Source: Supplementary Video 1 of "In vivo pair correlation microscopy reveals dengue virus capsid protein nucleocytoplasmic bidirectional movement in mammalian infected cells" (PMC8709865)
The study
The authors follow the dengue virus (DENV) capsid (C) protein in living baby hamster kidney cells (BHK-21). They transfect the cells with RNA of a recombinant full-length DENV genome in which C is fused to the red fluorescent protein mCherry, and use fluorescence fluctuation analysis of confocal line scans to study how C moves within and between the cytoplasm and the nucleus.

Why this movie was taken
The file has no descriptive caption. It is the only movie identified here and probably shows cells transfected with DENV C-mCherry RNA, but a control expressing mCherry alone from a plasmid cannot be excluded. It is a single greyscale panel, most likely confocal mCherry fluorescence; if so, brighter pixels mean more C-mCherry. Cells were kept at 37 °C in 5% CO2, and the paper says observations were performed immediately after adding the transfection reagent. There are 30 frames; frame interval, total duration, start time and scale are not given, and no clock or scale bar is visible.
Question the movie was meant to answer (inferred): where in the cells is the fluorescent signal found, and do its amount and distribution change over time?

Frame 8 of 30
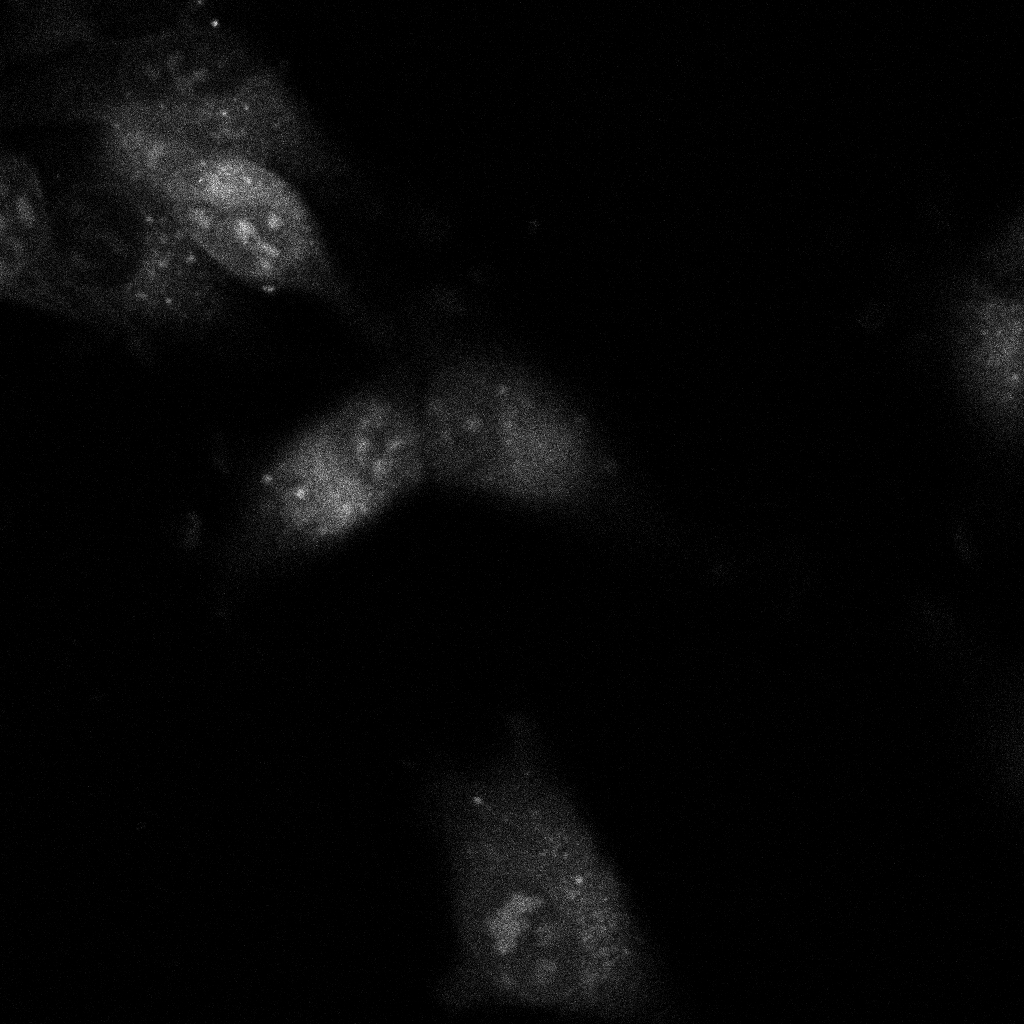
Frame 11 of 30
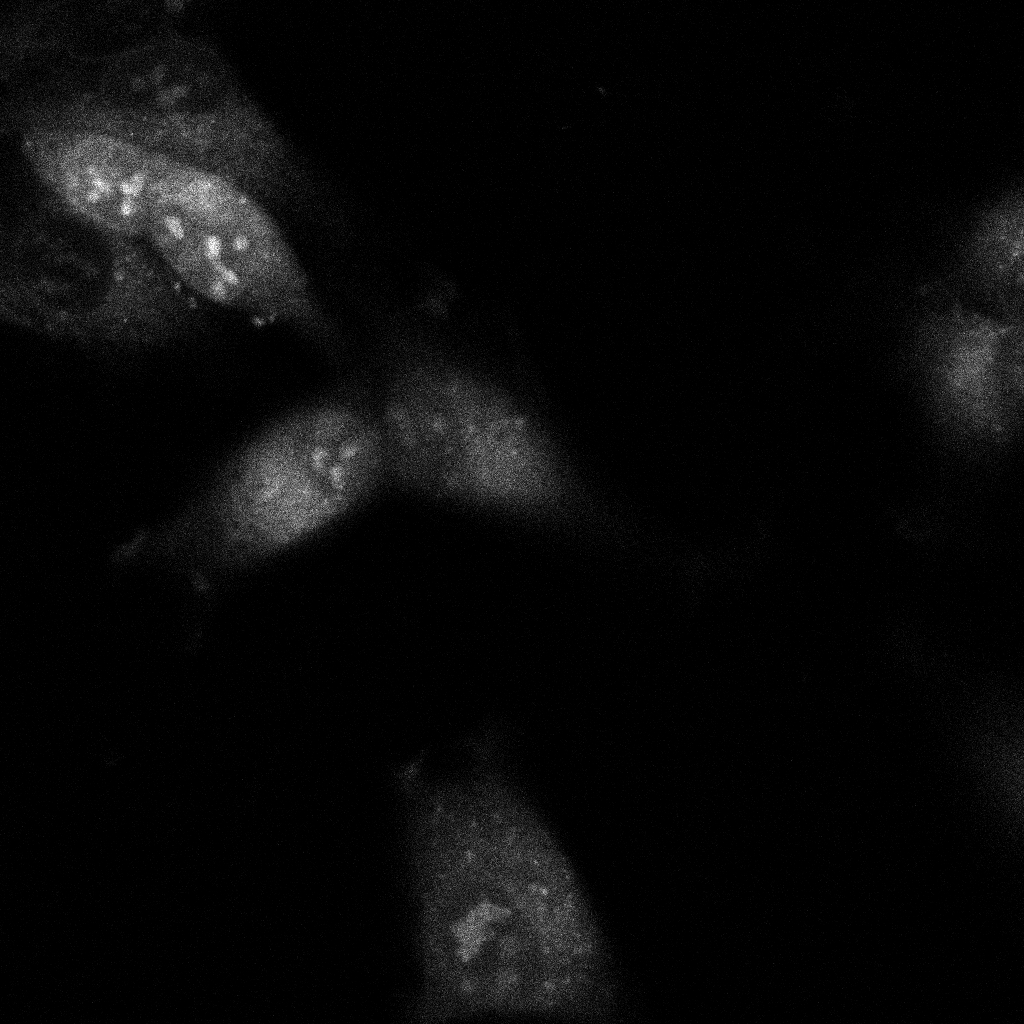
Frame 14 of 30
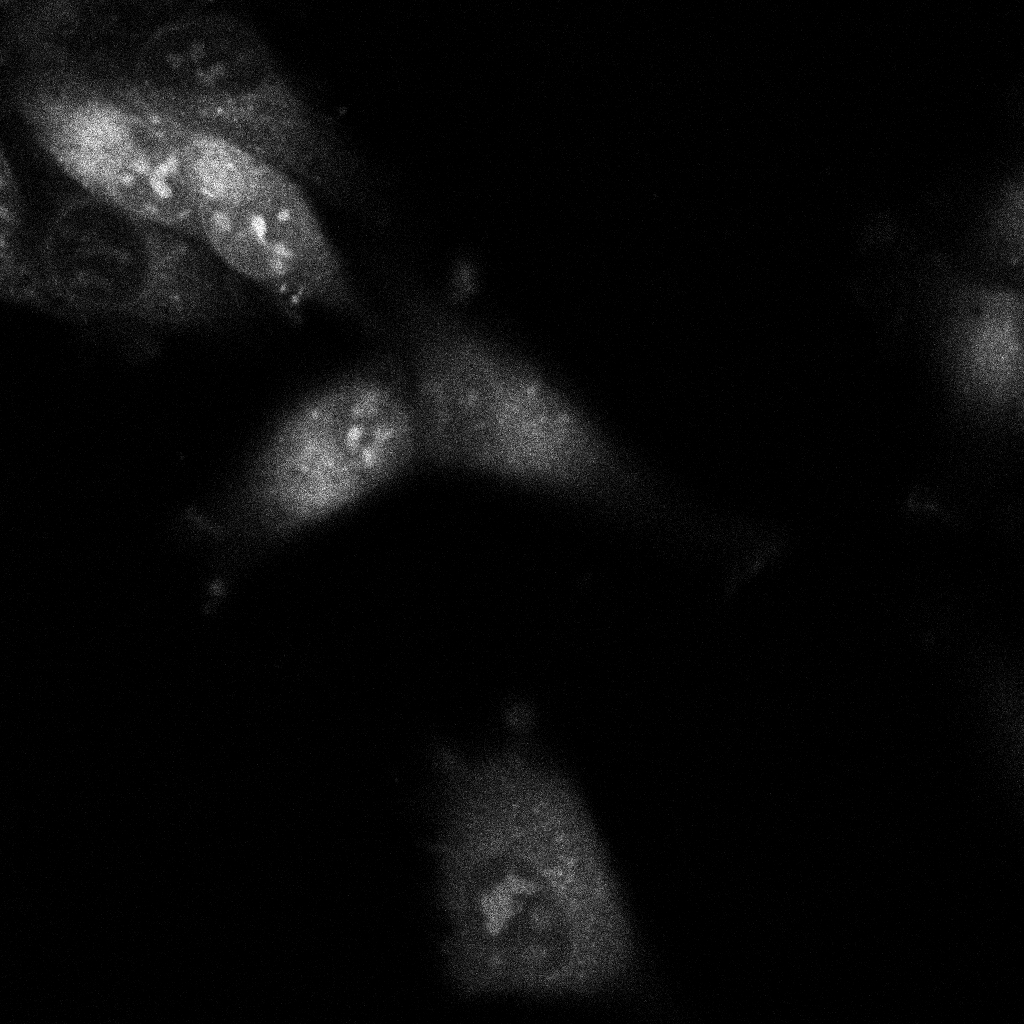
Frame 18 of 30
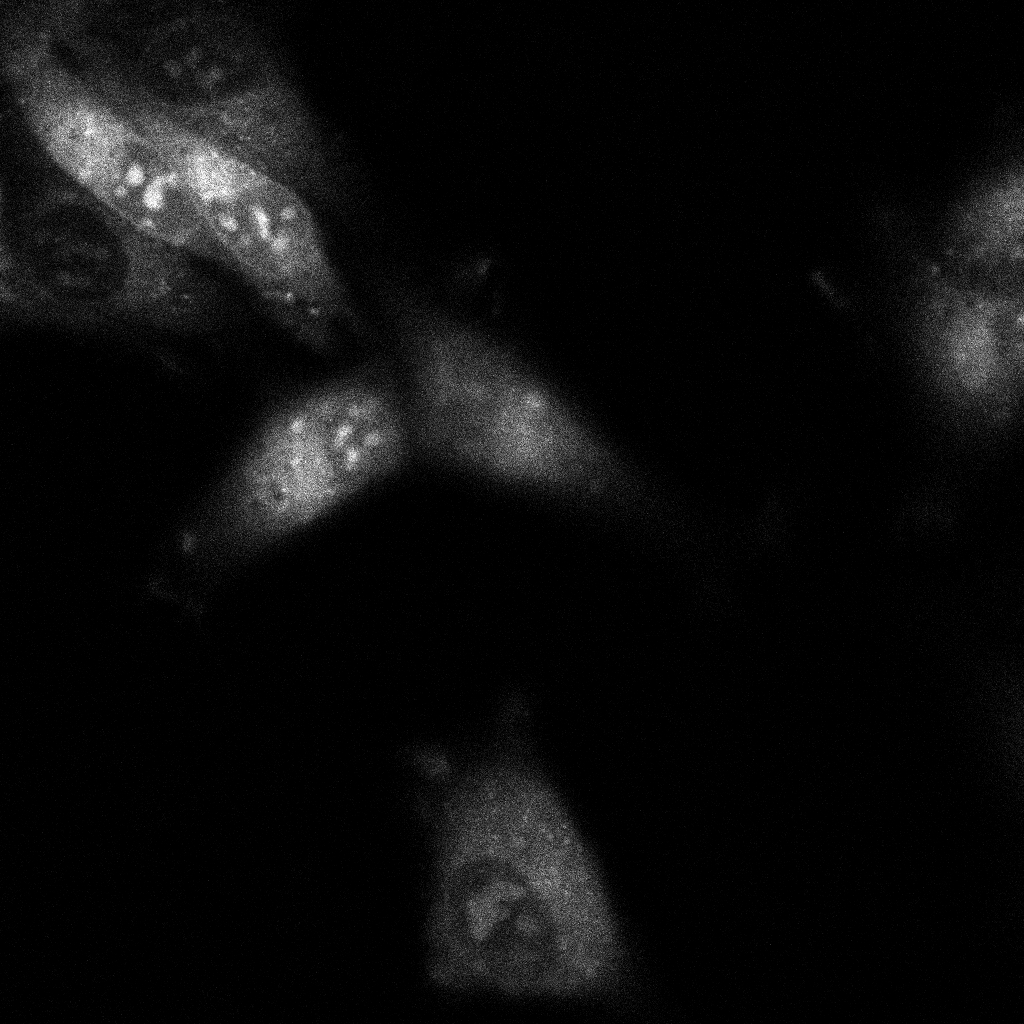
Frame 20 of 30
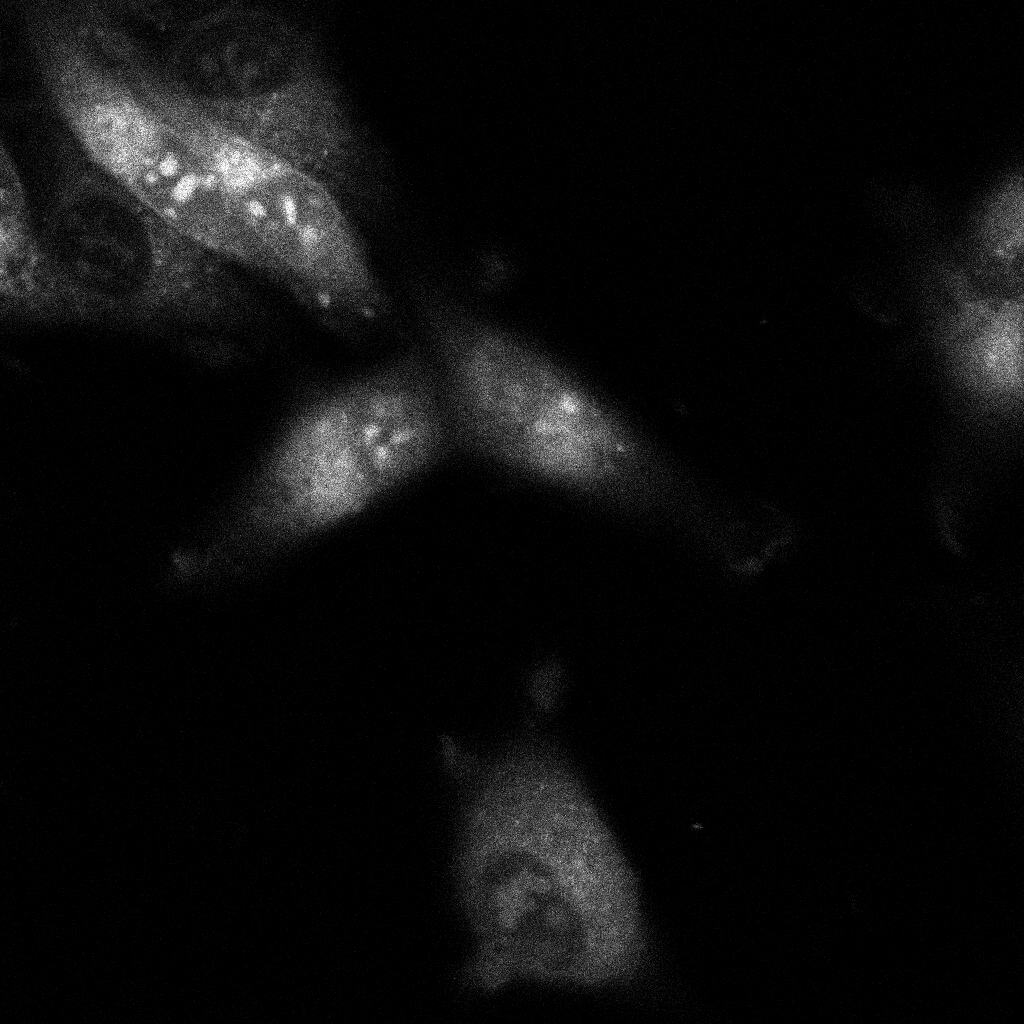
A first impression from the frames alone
A nucleolus that held most C early is overtaken by its own cytoplasm, reversing the nucleolus-to-cytoplasm ratio. The nucleolus is clearly the brightest structure at frame 8, matches the cytoplasm near frame 18, and is dimmer than it by frame 30. The nuclear outline stays sharp and the nucleoplasm does not fill. The cytoplasm nearly doubles, so nuclear C does not simply track supply. C is basic and binds RNA, so newly made viral RNA, ER membrane or lipid droplets could become a competing sink. Import could also close, or the nucleolus could release C. Slow axial drift could mimic the nucleolar dimming, but it explains the cytoplasmic rise beside a flat nucleus less easily.

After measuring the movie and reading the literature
Dengue capsid: cytoplasm overtakes nucleolus, cause unproven
In the lowest cell the tagged dengue capsid signal about doubles in the cytoplasm while the nuclear total stays level and its largest nucleolar lobe fades, so the brightest place switches (2 of 4 cells measured show this switch); neighbouring lobes in the same nucleus behave differently, so part of the fading may be the optical slice moving rather than protein leaving.

Tagged dengue capsid (C) is made in the cytoplasm, enters the nucleus and gathers in nucleoli. In the lowest cell the large nucleolus begins as the brightest structure and ends dimmer than the cytoplasm. The tests that would say why, a z-stack with a nucleolar marker, or a replication-dead genome, cannot be run on this single-slice movie, and there is no second movie.

The reversal is in the pixels: lobe over upper cytoplasm is 1.82 at frame 8, 1.10 at frame 18, about 1 at frames 20-21 and 0.64 at frame 30, with constant noise slope. The lobe brightens to frame 13 before it falls, and it never held most C: about 10% of in-plane signal early, 5% late. The nuclear sum is flat from frame 11 while cytoplasm gains 70%.

Of four cells measured, three show nucleolar rise then fall, and two cross from nucleolus-brighter to cytoplasm-brighter: lowest and topright. The left cell starts below 1 and its cytoplasm does not rise steadily; the middle-left nucleolus dips and then ends at its highest. The flat nuclear sum was measured in the lowest cell only. I give about 60% to a real shift towards cytoplasmic retention; what retains C is untested.

The lobe's own dimming is less secure. Within one nucleus the main lobe loses contrast 58 to 21, a second barely changes (25 to 21), and a third disappears. The main lobe widens, so its sum falls only about 15%. Three separated flat cells turn over at frames 13-16, and nucleoplasm falls too in two of them. A change of optical level or nuclear shape fits this, at about 55%. Against it, the lobe keeps its shape, its edge does not consistently blur, and nucleoplasm regions in the lowest cell rise 37.8 to 45.4, as true release would give; I put release at 25-30%.

The source paper (Figs 1, 5, 7 and supplement opened) reports nucleolar and cytoplasmic C and two-way transport, but no such time course where read. The nearest paper, the 2020 companion, reports both compartments filling, and bright nucleoli at 25 h. Hepatitis B core does fill and empty nucleoli. What is left as new is a possible dengue case of that pattern in a few cells of one movie, not established.

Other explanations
1. Real release from nucleoli, or export exceeding import: about 25-30% as the main cause of the dimming. For: lobe/nucleoplasm ratio falls smoothly 2.85 to 1.46 and nucleoplasm regions rise 37.8 to 45.4; 3 of 4 cells dim; the source measures C export. Against: second lobe loses little contrast; main-lobe sum falls only about 15%; nucleoplasm falls in topright and left; 1 of 4 cells does not follow.
2. Cytoplasmic sink (viral RNA, ER, lipid droplets) as the reason for retention: about 35%, untested. For: sharp rise outside a flat nucleus; C is known on ER and lipid droplets. Against: no marker; cytoplasm becomes smoother, not droplet-like (relative texture 0.12 to 0.05).
3. Import closing: about 15%, untested. For: flat nuclear sum. Against: balanced import and export, or drift, gives the same; middle-left nucleolus ends higher.
4. Bleaching or gain change alone: under 5%; same cell's cytoplasm rises and noise slope is constant.
5. mCherry-alone control: under 5%; nucleolar accumulation resembles C-mCherry in Fig. 1d, and the 2020 companion says mCherry alone is not expected to accumulate in a specific place.

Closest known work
Nearest opened: PMC7260208: same group, same C-mCherry genome in BHK, 0-6 h live imaging; nucleolar accumulation by 2 h, Fig. 2 legend reports accumulation in both cytoplasm and nucleus from 1.5 to 5.5 h; nucleoli bright in different cells at 3, 6, 18 and 25 h. Same: both fill. Left as new: only the mid-movie fall of nucleolar signal and the ratio reversal (2 of 4 cells); figure and movie of that paper not seen.
PMC4451415 (opened): review; nucleocapsid proteins usually nuclear early, then back to cytoplasm, but says dengue C remains high in the nucleus to 72 h (citing Sangiambut 2008, not opened).
PMC8545122 (opened): hepatitis B core fills then empties nucleoli and ends cytoplasmic; different virus, fixed cells, hours to days.
PMC9006885 (opened): live Zika capsid for 201 min; nucleolar and perinuclear signals both increase; no reversal stated.
PMC11926096 (opened): dengue C nuclear/cytoplasmic ratios in fixed cells, with drug-induced cytoplasmic retention.
PMC7168633 (opened): review mentioning removal of West Nile C from the nucleolus by a host factor.
PMC2760139 (opened): nuclear versus lipid-droplet C depends on fixation.
PMC10127671 (search opening only): hepatitis B core, nuclear to cytoplasmic through division.

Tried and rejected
Gain change and saturation rejected. Lateral motion handled by registration. Edge-blur test noisy and, if anything, against defocus. Puncta count is a weak focus gauge. Frame 30 values for topright and left in a check include cytoplasm (topright ratio rises to 0.79, left to 1.12) and were dropped in favour of tracked values. The left tracked series was cut after f26; the omitted f27-29 values rise again (30.2, 32.3, 34.1), which I attribute to the bright neighbour entering the patch, not proved. Middle-left nucleolus dips from 186 (f16-17) to 162 (f23) before ending at 220, so it is not a clean steady filler. The nucleolar-share test refuted 'held most C'. Middle-right, right-edge and two bright top cells were not measured (out of focus, edge or overlapping), so they are not counted.

